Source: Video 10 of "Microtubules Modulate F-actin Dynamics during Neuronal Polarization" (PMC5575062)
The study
The authors film cultured embryonic rat hippocampal neurons before and during axon formation, and ask how microtubules, actin filaments (F-actin) and drebrin, a protein that binds F-actin and the microtubule plus-end protein EB3, relate to one another.

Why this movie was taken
It compares normal drebrin with two versions altered at serine 142, a phosphorylation site. Three neurons are shown side by side, all at stage 2 (several neurites, no axon yet). Left: Drebrin-YFP (normal, the control). Middle: DrebrinS142A-YFP (phospho-dead; cannot be phosphorylated at this site). Right: DrebrinS142D-YFP (phospho-mimetic; imitates phosphorylation). All also express Lifeact-RFP, which labels F-actin. Drebrin appears to be shown in green and Lifeact in red, so overlap looks yellow to orange; the colour key is not printed. Epifluorescence, 60x objective, one frame about every 2 s for 5 min (151 frames). No clock or scale bar is visible.

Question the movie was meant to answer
Where are drebrin and F-actin in each cell, and how do the neurite tips and their F-actin behave over time with each drebrin version?

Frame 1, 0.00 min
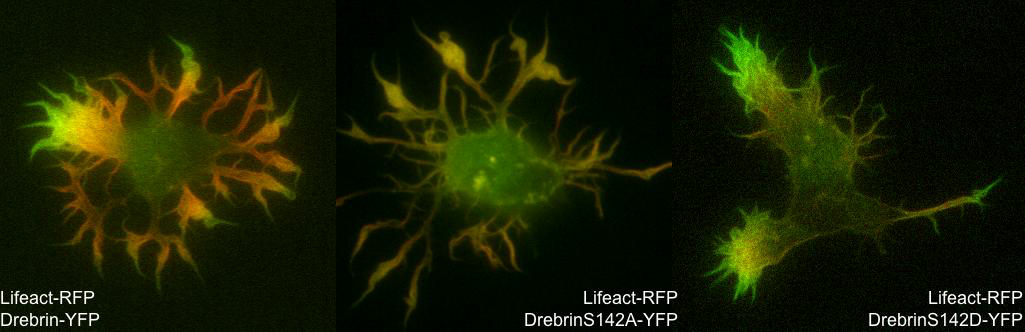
These are stage 2 hippocampal neurons, which carry several neurites and have not yet committed one to become the axon. Each neurite ends in a growth cone, where actin assembles at the leading edge and flows rearward while microtubules push in from the shaft. Drebrin binds and bundles F-actin and also binds EB3 on microtubule plus ends, so it could help guide microtubules into filopodia. In other work, Cdk5 phosphorylation of S142 relieves an internal block on F-actin bundling, and the phospho-mimetic and phospho-dead forms enhance and inhibit neuritogenesis (PMC5537610); it also eases microtubule binding (PMC4422745). The movie tests whether locking that site in either state alters F-actin and tip behaviour.

The control neuron already separates the two labels: one dominates the distal fringe of its broad growth cone, the other its base and the short branched processes. The S142A neuron has many thin neurites with small swellings and nearly uniform overlap along them, suggesting drebrin lies along most of their F-actin; only its soma is dominated by the label that marks the fringe elsewhere. The S142D neuron has fewer processes, two ending in broad, spiky growth cones, with one label again concentrated at the fringe. The provisional colour key makes that fringe drebrin-rich, but drebrin accumulates in the transition zone behind the filopodia (PMC4422745), and a drebrin-only tip without F-actin is hard to explain, so the fringe is probably Lifeact. One cell per construct, at one time point, cannot establish an effect of the mutations.

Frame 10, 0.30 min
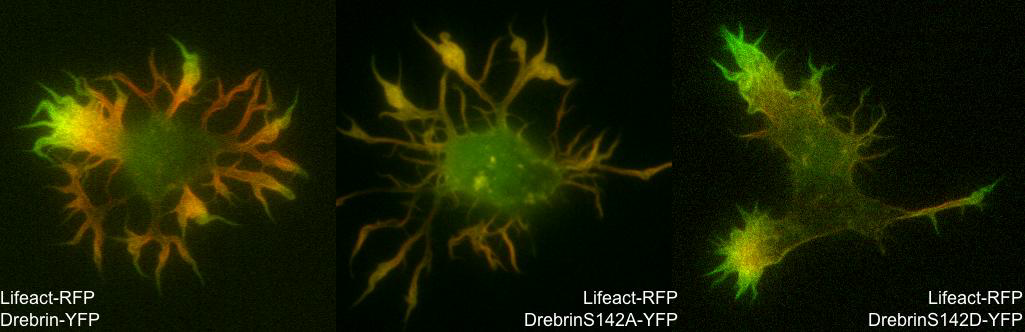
Over these 18 seconds, actin at the growth-cone edge turns over while the rest of each cell holds its shape. In the S142D neuron, the upper growth cone remodels most: its crowded brush of filopodia resolves into fewer, clearer spikes, and one lateral filopodium broadens, then narrows and bends. The lower cone's spikes also shift. The control's broad growth cone rearranges its fringe filopodia too, without clear net advance. Tip polymerization working against retrograde flow, with bundles merging or swinging sideways, probably explains this, although flow itself is not resolved.

The label enriched at the fringe stays there as the spikes move, while the mixed-label bases and short side processes change little. This fits a Lifeact-rich, fast-turnover periphery with drebrin on more stable actin behind it, but does not settle the colour key. The S142A neuron barely changes. Its narrow tips have little broad fringe to remodel, so its stillness could reflect growth-cone form as much as the mutation.

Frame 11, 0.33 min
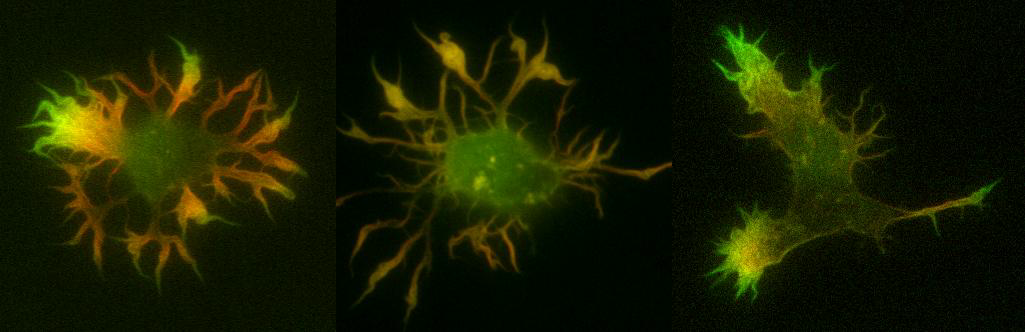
Over these two seconds, none of the three neurons changes its architecture. Actin turnover in growth cones typically moves material only a fraction of a micrometre in that time, so this stillness does not mean the actin is static. The slight differences in the S142D neuron's slender neurite, at its tip and in the filopodium beneath its shaft, are too small to call growth or retraction.

That neurite does add something about organisation. Its shaft carries both labels, while its narrow tip and side filopodium are enriched in the label that marks the broad growth-cone fringes, probably Lifeact on newer, drebrin-poor actin. A slim tip can therefore still separate the two labels, so narrowness alone is a weaker explanation for the S142A neuron's near-uniform overlap. Phospho-dead drebrin might spread further along F-actin, but expression level or display scaling could give the same look.

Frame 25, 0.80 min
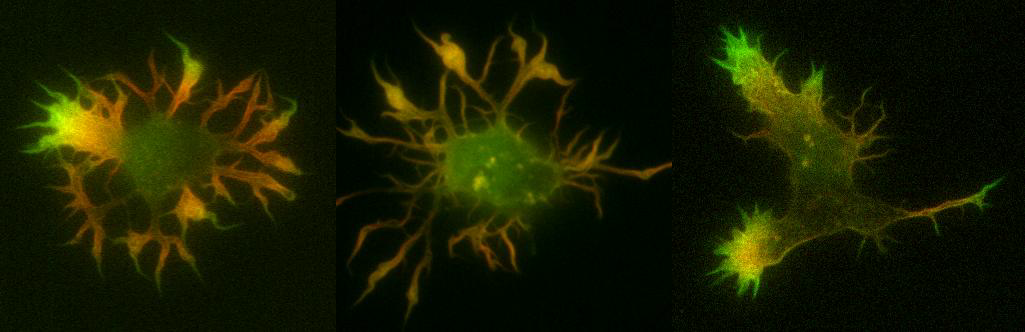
The S142D neuron is reorganising actin along its flank as well as at its growth-cone tips. On the side protrusion behind the upper growth cone, two splayed filopodia draw together and the gap between them fills, leaving a compact, pointed fan by about 0.73 min. Filopodia probably zippered together while branched actin filled the web between them. The fan is rich in the fringe label, probably Lifeact, while the base keeps the mixed signal. The other label brightens slightly in all parts of both mutant neurons at once, which suggests an imaging effect rather than drebrin recruitment.

Two mixed-label puncta in the S142D soma, both faintly visible from the start, brighten one after the other: the upper from about 0.45 min, briefly ring-like at 0.57, and the lower only from about 0.75. Their staggered timing fits local F-actin turnover better than a focus shift. In other stage 2 neurons, somatic F-actin puncta that contain drebrin come and go at fixed sites near the centrosome (PMC6893363). S142A already had brighter somatic puncta, so these are not unique to one mutant.

The control's broad growth cone reshuffles its spikes without clear advance. S142A neurites largely hold their form, but one long filopodium on a branched tip begins to bend sharply near its end.

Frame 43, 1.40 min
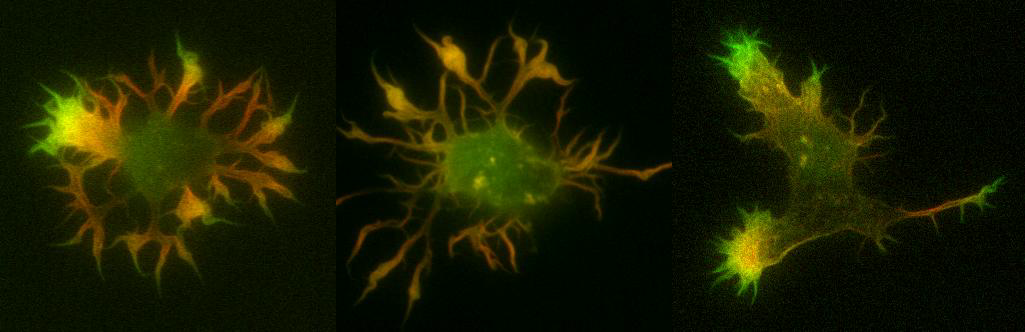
The S142D neuron is assembling short-lived, mixed-label structures in the proximal part of its upper neurite, behind the Lifeact-like fringe. A small ring appears at the notch beside the side fan around 1.10 min. Others become visible in the neurite by 1.20 to 1.30 min, while the notch ring fades by 1.40. Hollow centres suggest actin coats around macropinosomes or other vesicles, although podosome-like actin rings are possible and no uptake is visible. In the soma, the lower punctum falls to about half its contrast around 1.10 to 1.20 min and then returns, while the upper one stays bright, so each site probably assembles and disassembles independently.

The slender neurite's leading filopodium buckles into a step while a side filopodium at its base lengthens and another on the shaft becomes prominent, as if rearward pull were shortening a tip held in place. The control's large growth cone ends with shorter, more compact spikes, consistent with retraction or folding outpacing tip assembly. In the S142A neuron, the bent filopodium on the branched tip becomes a hook, so a slow retraction or buckling is under way there although the other neurites keep their form.

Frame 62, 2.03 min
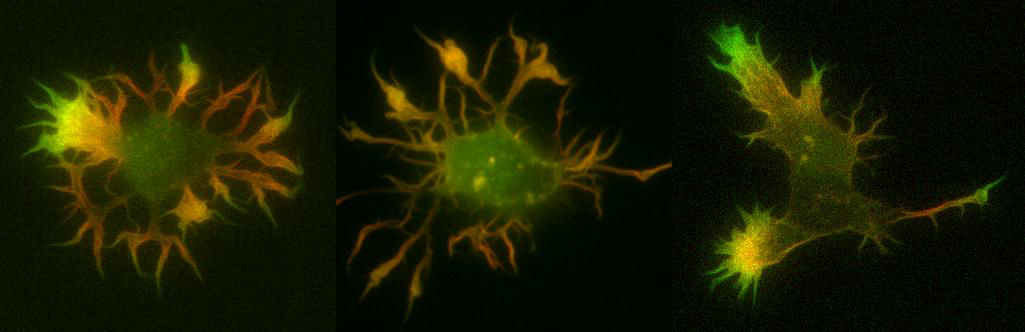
The S142D neuron's upper growth cone is converting a spiky edge into a smoother, blunter front. Its crowded filopodia thin out in steps from about 1.60 min, and by 2.03 the fringe is a more continuous sheet with a few long lateral spikes. Filopodia probably folded back or merged while branched actin filled the gaps, although part of the edge tipping out of focus could look similar. The fringe label, probably Lifeact, follows the remodelled edge, and the mixed label stays behind it.

The rings within this neurite are gone by about 1.60, leaving lengthwise streaks that suggest bundled actin, but a bright focus returns at the notch around 1.80 to 1.90 and then fades. The neurite rings' brief life and the notch's reuse favour transient actin assembly over stable adhesions. The somatic puncta dim and recover but remain visible.

A filopodium on the soma's flank forks near its tip by 1.73. The slender neurite's buckled filopodium is drawn into a bright knot at the end of the shaft, and the part beyond it straightens, so slack in the bundle was probably pulled back into the tip. The control cone extends longer spikes again. The S142A neuron's hooked filopodium curls further toward its swelling; its other tips change little.

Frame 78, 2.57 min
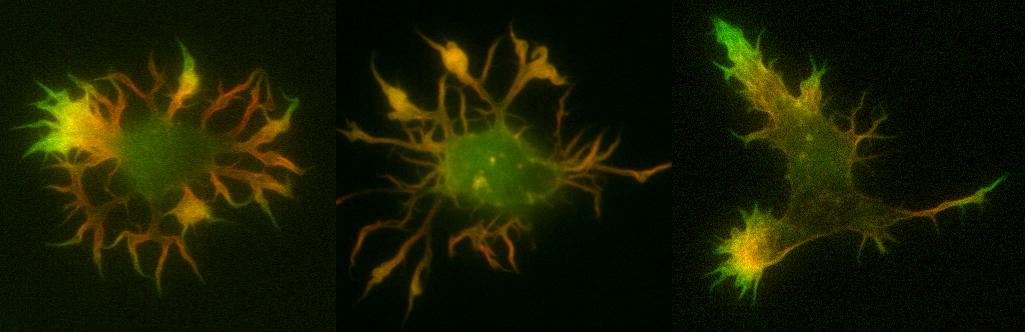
The S142D neuron's upper growth cone is drawing in its sides, turning the broad, smooth front seen at 2.03 min into a tapered one with a jagged flank. The neurite behind it also narrows, and its lengthwise mixed-label streaks stand out against a deeper notch beside the side fan. Actin bundles probably gather inward while the veil between them withdraws, perhaps under myosin contraction. Thus the smooth sheet was a passing phase. The knot at the slender neurite's tip spreads into a triangle by about 2.20 to 2.30 and then thins, leaving a straight leading filopodium with little net extension and the Lifeact-like label still at its end. In the soma, the upper punctum dims until about 2.30 and then partly recovers, while the lower one weakens gradually but stays visible.

The control's large cone also remodels: one fringe filopodium hooks around 2.30 and others lengthen, nudging the edge outward. Active tips are therefore not peculiar to S142D. S142A neurites keep their layout, but the hooked filopodium on the branched tip closes into a loop by 2.57 and a side filopodium on another swelling disappears. Filopodia in other cells coil when myosin twists their actin shaft (PMC8960877); twist or retraction against a held tip could explain the loop.

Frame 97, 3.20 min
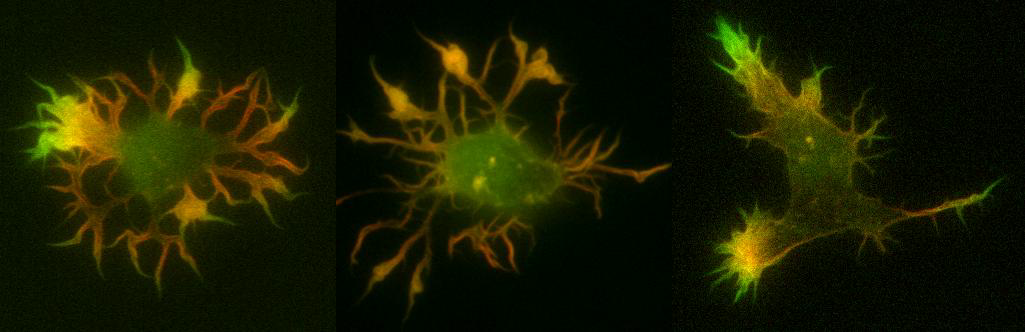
The control neuron's large growth cone is breaking a continuous fringe into separate spikes. From about 2.77 min the clefts between filopodia deepen, and by 3.00 the veil has drawn back, leaving a few long filopodia on the upper side. One of these is bent into a hook by 3.00, while the lower spikes crumple into a short, blunt lobe by 3.20. Branched actin between the bundles probably disassembles or flows rearward faster than it is replaced, and the bundles buckle as they lose support or are pulled back. The Lifeact-like label stays in the spikes and the mixed base holds its place, so this is reorganisation of the periphery rather than collapse of the whole cone.

The S142D upper cone stays tapered but grows a more frayed flank, and a side filopodium on its slender neurite lengthens. The upper somatic punctum more than doubles in contrast between about 2.87 and 3.07 min while the lower one stays level, so this is a local burst of assembly rather than a focus change. In the S142A neuron the looped filopodium tightens against its swelling, and the other neurites keep their form.

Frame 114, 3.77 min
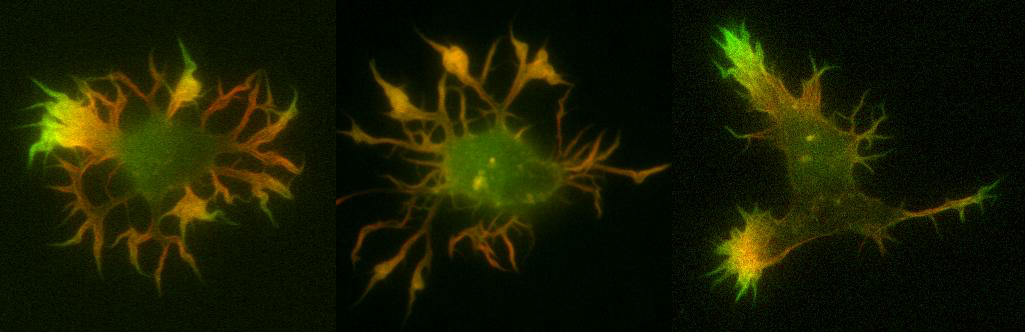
The S142D neuron is stripping its side fan of the dynamic actin that filled it. From 3.20 to about 3.70 min the fan's fringe label, probably Lifeact, falls by about a quarter while the other label drops only about a tenth, so the other comes to dominate a body that keeps roughly the same outline. Lengthwise streaks appear in it, and the forked filopodia already present at its tip lengthen and keep the fringe label. If the labels are read correctly, branched actin was lost and drebrin was left behind on the remaining bundles, rather than newly bound. Global bleaching is unlikely, because the growth-cone fringes keep their signal.

Other filopodia lose their straightness: one beside the upper cone crumples from about 3.47, and one on the soma's flank curls into a hook, probably buckling under rearward pull. The slender neurite's point splays again. A bright focus returns at the notch around 3.60. The lower somatic punctum fades to about 3.50 and returns by 3.67 while the upper stays bright, so the two cycle separately.

The control cone replaces its blunt lower lobe with a downward spike, so that retraction was local and reversible. The S142A neuron's loop is taken up into its swelling, leaving a pointed lobe with a fine new filopodium, so even these quiet tips remodel slowly.

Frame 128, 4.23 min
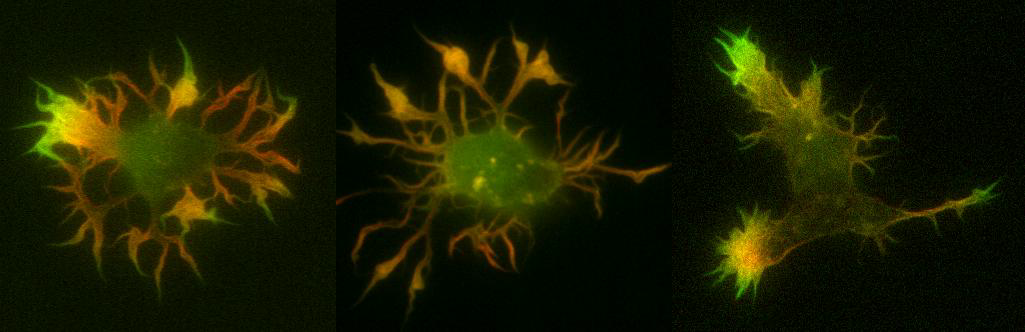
The S142D neuron is refilling the side fan it had just thinned. The fan's fringe label, probably Lifeact, rises by nearly a third while the other label hardly changes, and a small veil spreads up between the forked filopodia, which persist but shorten by 4.23 min. New F-actin therefore probably assembled on a drebrin-bearing scaffold; bleaching could not restore the signal, and drebrin loss is not seen. Both labels also brighten in the upper cone and the neurite behind it regains fringe label, so the change extends beyond the fan.

The crumpled filopodium beside the upper cone straightens into a spike from about 3.93, so tip assembly probably again outpaces rearward pull. The notch focus brightens strongly around 4.00 to 4.13, with a bright strand along that edge by 4.17, suggesting a recurrent site of actin assembly or tension. A second focus appears at the fan's base by 4.10. The lower somatic punctum fades from about 4.10 while the upper stays.

The control cone swings its downward spike back toward the cell; by about 4.10 it is folded beneath the cone and reaches toward a neighbouring process, with a new point growing where it bent. Another upper filopodium curls. In the S142A neuron, the leading filopodium of one swelling shortens and its tip thickens into a knob.

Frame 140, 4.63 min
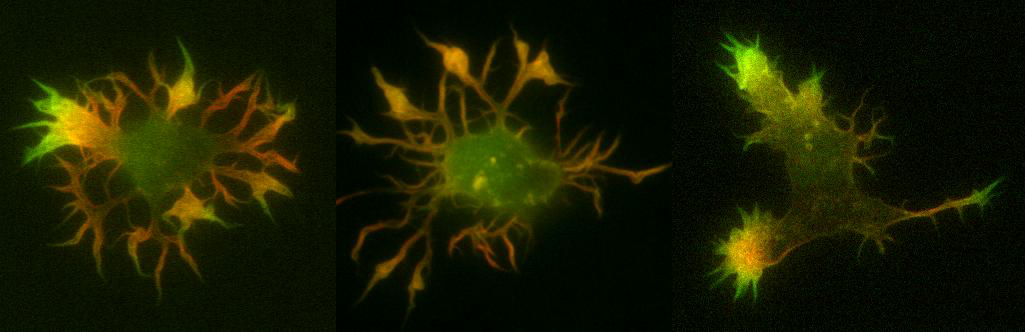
The S142D neuron is rebuilding the web of its side fan while assembling actin foci deeper in the soma. The fan's fringe label keeps rising and by 4.63 a continuous, Lifeact-like veil joins the tip filopodia at the edge, consistent with renewed branched-actin assembly. Loss and refilling within about a minute make the thinning at 3.77 a fluctuation rather than maturation into a stable process.

The notch focus fades after about 4.20, leaving its strand, while the focus at the fan's base persists and brightens. A new, hollow-looking focus appears just below the upper somatic punctum from about 4.53; the old lower punctum, further away, is absent. The new ring weakens the distinction between somatic puncta and the neurite rings: both could be actin coats on vesicles, or actin foci whose centres are unresolved.

The upper cone's front gathers into a compact, bright mass with short radiating spikes, and the two labels overlap more within it as the fringe label also rises in the neurite behind. The control cone draws its folded lower strap up into a single broad spike and coils one upper filopodium before reopening it, so protrusion again balances retraction there. S142A neurites hold their overall form.

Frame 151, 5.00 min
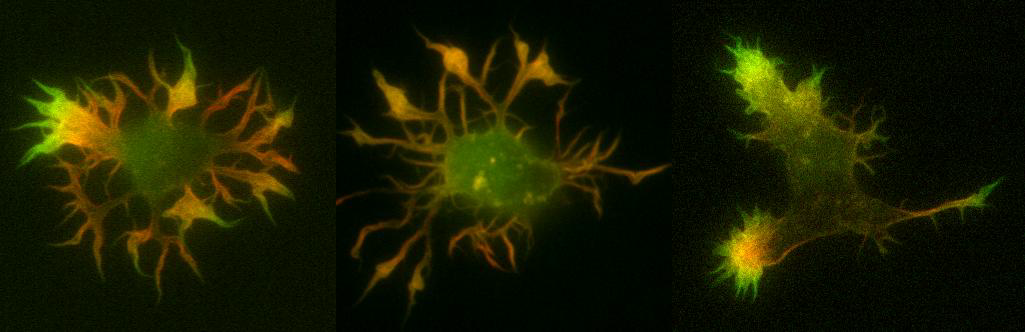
The S142D neuron is dispersing the compact actin mass at its upper cone. The dense front loosens from about 4.70 min, and by 5.00 both labels are brighter in the neurite behind it, along a scalloped, spikier flank, while the lower cone stays level. Rearward flow with new side protrusion could explain this; softer focus near the end may exaggerate it. The ring below the upper somatic punctum fades by about 4.90, the upper punctum dims to about 4.77 and partly recovers, and the lower one reappears from about 4.85. Separate timings again point to independent assembly sites, as in other stage 2 neurons (PMC6893363). The slender neurite draws its fine tip spikes together.

The control cone keeps its spikes long and separate without clear net advance. The S142A neurites keep their layout, but the leading filopodium of one swelling ends blunt and visibly shorter than at the start.

Over five minutes, control and S142D tips cycle between veil and spikes within tens of seconds, while S142A, with labels overlapping, mainly coils and shortens filopodia over minutes. That suggests drebrin state may affect actin organisation, but with one neuron each and an uncertain colour key it remains a hypothesis.

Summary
A growth cone's edge reflects a balance: actin assembly pushes filopodia and veil outward, while rearward flow and disassembly draw them back. In the control and S142D neurons this balance keeps shifting. One label marks the active fringes, probably Lifeact, and mixed signal lies behind, where drebrin is expected on more stable bundles.

The control's large cone loses veil and separates into spikes at 2.77 to 3.20 min, folds one spike beneath itself by about 4.10, then recovers long filopodia by 5.00 without clear net advance. The S142D upper cone goes from crowded filopodia at 0.00 to a smoother front at 2.03, a tapered, streaked form by 2.57, a compact mass at 4.63 and a broader, scalloped form at 5.00. Its side fan forms by 0.73, is depleted of fringe label at 3.77 and refills by 4.63, and its slender neurite's tip buckles, knots and straightens. The S142A neurites keep their layout but slowly remodel: one filopodium hooks by 1.40, loops by 2.57 and is taken into its swelling by 3.77, and another shortens by 5.00. No neuron establishes an axon in five minutes.

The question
The movie answers partly. In the control and S142D neurons, the labels separate at active tips, with one enriched at the fringe and mixed signal proximally (0.00, 2.57, 5.00). In S142A they overlap along most neurites throughout. Control and S142D tips remodel within tens of seconds, whereas S142A tips change slowly: over 20 s its edge moves about half as much as the control's, over 2 min about two thirds. S142D therefore behaves more like the control, and S142A stands apart in speed rather than being static.

The provisional key would make the fringe drebrin-rich; I read it as Lifeact because drebrin accumulates in the transition zone of growth cones (PMC4422745), but no separately labelled channel confirms it. The other label's early rise through both mutant neurons also occurs in a neuron with normal drebrin in another movie, so it is probably an imaging effect. One neuron per construct, with different shapes and possibly different expression levels, cannot show that S142 causes these differences. Microtubules and EB3 are not labelled.

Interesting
First, foci and rings in the S142D soma and neurite brighten and fade at recurrent sites: two somatic puncta, on separate schedules, and the notch beside the fan (about 1.1 to 1.4, 1.9, 3.6 and 4.1 min). Staggered timing argues against focus alone. Somatic F-actin puncta with drebrin are intermittent at fixed sites near the centrosome in other stage 2 neurons, and S142D makes them fewer and longer-lived (PMC6893363). I am fairly sure the recurrence is real; whether the rings coat vesicles is open. Confocal stacks with centrosome and membrane markers would test this.

Second, the side fan loses about a quarter of its fringe label and regains it within about a minute, while the other label changes little. F-actin may turn over on a steadier drebrin-bearing scaffold. The change is measured, the mechanism a guess. Arp2/3 inhibition with an EB3 label would show whether branched actin is needed and whether microtubule entry stabilises the fan.

Third, from about 3.8 min both labels brighten in the S142D upper cone and its neurite as they fall in the soma, while the lower cone stays level. Actin with drebrin may move from the soma into one neurite; somatic F-actin does translocate to the periphery in other neurons (PMC6893363). Softer focus near the end makes me only moderately sure. Photoconverting somatic actin, with focus held, would test it.

